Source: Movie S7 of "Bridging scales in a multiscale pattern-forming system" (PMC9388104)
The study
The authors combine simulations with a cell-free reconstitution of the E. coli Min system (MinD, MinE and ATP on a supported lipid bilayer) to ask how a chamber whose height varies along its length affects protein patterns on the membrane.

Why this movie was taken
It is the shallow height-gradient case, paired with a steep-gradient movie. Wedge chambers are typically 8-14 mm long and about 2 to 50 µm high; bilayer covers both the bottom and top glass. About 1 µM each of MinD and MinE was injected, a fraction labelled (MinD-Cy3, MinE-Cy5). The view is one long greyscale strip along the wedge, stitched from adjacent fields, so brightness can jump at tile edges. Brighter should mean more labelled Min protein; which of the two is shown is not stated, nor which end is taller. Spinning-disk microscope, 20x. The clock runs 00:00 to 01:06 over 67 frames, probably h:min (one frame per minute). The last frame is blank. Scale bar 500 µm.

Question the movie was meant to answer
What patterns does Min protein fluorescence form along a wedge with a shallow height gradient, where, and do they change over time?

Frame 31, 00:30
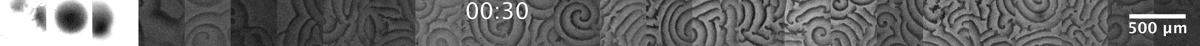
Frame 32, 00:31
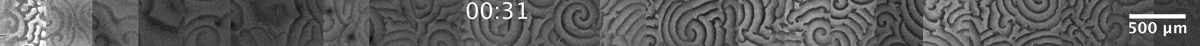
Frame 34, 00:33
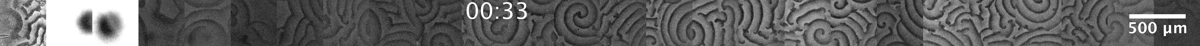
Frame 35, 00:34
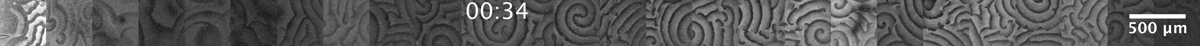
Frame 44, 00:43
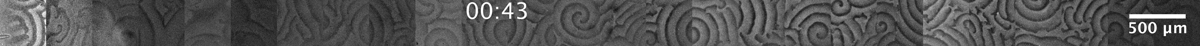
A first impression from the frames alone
An established spiral dissolves into broad pulsing and waves later re-form. Seen: the core fills with a soft depleted patch at 00:32–00:34, the spiral is gone by 00:35, dome-like and round depleted areas follow until about 00:41, and small curls appear from 00:44. Elsewhere the trend is from near-synchronous release to waves, so this is a local reversal. Established: reported work in uniform chambers describes both patterns under the same conditions at intermediate height. Inference: the region may be bistable, or slow parameter drift may have carried it across a boundary and back.

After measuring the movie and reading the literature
A Min spiral briefly reverts to pulsing
In one 0.4 mm patch of one wedge chamber, a spiral of Min protein that had lasted over 20 minutes gave way for about 8 minutes to broad pulses and then to new small waves, while thin waves continued in the neighbouring fields.

What cannot be tested comes first. One unperturbed event, sampled once a minute in a 0.4 mm tall strip, cannot show bistability, and it cannot show whether the spiral's core died or slipped out of view.

What is seen is firm. Min proteins can make travelling spirals or pulse almost in step over hundreds of micrometres. In this wedge the stretch near the left end begins by pulsing and fills with waves. At one of 22 tile positions that trend reverses. A spiral visible from about frame 8 opens its core at f29–32; a soft depleted patch fills it at f33 and f35; broad domes and discs follow to about f42; hooks and curls appear from f43–45. In the lower half of the field the fine-scale share of contrast falls from 0.85–0.88 to 0.18–0.36 and returns to 0.76. The upper half stays sharp to f38, which argues against focus, light or display scaling. The lower half is flagged under four of four scan thresholds, the upper half under two of four.

The apparent frequency there switched 0.24, 0.37, 0.25 cycles/min while four of four adjoining half-fields fell over the first step. That argues against a chamber-wide swing. It is not a general signature: among eight S5 events only one rose clearly, four rose slightly and three were flat or fell. The values are aliased in any case.

Loss of the spiral defect near a transition between phase waves and spirals fits best. Departure of the core past the lower edge is a close rival. A local change in protein ratio was not measured.

Repetition: one of three other movies. In S5 a spiral broadens into bands and thin arcs return, and 10 of 54 half-fields are flagged, not all checked by eye. S6 gives none of 48. S3 gives three of 32, which do not look like this event in the frames seen.

The source paper mentions occasional transitions and its Fig. S3 caption describes both directions, but not this event. PMC8175580 already describes defect creation and annihilation, multistability and simulated intermittency. What is left as new is one followed round trip in a wedge, so the interest is low.

One side result: by eye, Fig. S4's steep strip matches this file and its shallow strip matches Movie S6, so the two movies appear exchanged relative to their legends.

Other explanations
1. The core drifted off the lower edge and a neighbouring pulsing domain moved in (25%). For: the core was close to that edge at f19–25, and the f38 disc and later arcs are centred low. Against: the core is well inside the field at f30–32, and the dark patch grows inside it. Cannot be settled with a 0.4 mm tall strip.
2. Parameter drift across a boundary and back (5%). Against: 4 of 4 adjoining half-tiles shifted in the other direction over the same step, so a chamber-wide swing is unlikely. A local E:D change is untested.
3. Focus, passing dark blobs or tile rescaling (3%). For: blobs are common (f27, f42) and rescale tiles. Against: the upper arm stays sharp at f33–38, blobs last about one frame, and the fine-scale share ignores overall gain.
4. Sampling alias (2%). One frame per minute makes frequencies untrustworthy in absolute terms, but cannot change pattern width within a frame.

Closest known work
PMC8175580 (opened, passages) is nearest. Same: protein concentrations, two membranes, homogeneous oscillations at intermediate height, multistability across repeats, hysteresis and intermittency in simulation with continual conversion among patterns, and experimental defect-mediated turbulence at 25 µm. Left as new: one followed spiral-to-broad-to-waves round trip in a wedge.
PMC9388104 (source, opened): both transition directions in Fig. S3 and Movie S5, as regional takeover; its theory assumes no multistability near onset.
PMC4923923 (abstract only): multistability and transitions of Min patterns in shaped living cells.
PMC9177070 (abstract only): switching between travelling and standing Min waves in artificial cells.

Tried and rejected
Lag correlation and percentile dark width did not separate the event from blobs and rescaling. Phase-singularity counting gave many spurious pairs, so no time of core death is claimed. A frequency signature of reversal was tested on 8 S5 events and not upheld. Scan flags in S3 were rejected as unlike the event. True periods could not be recovered for this movie. Searches for Min defect turbulence found nothing closer.

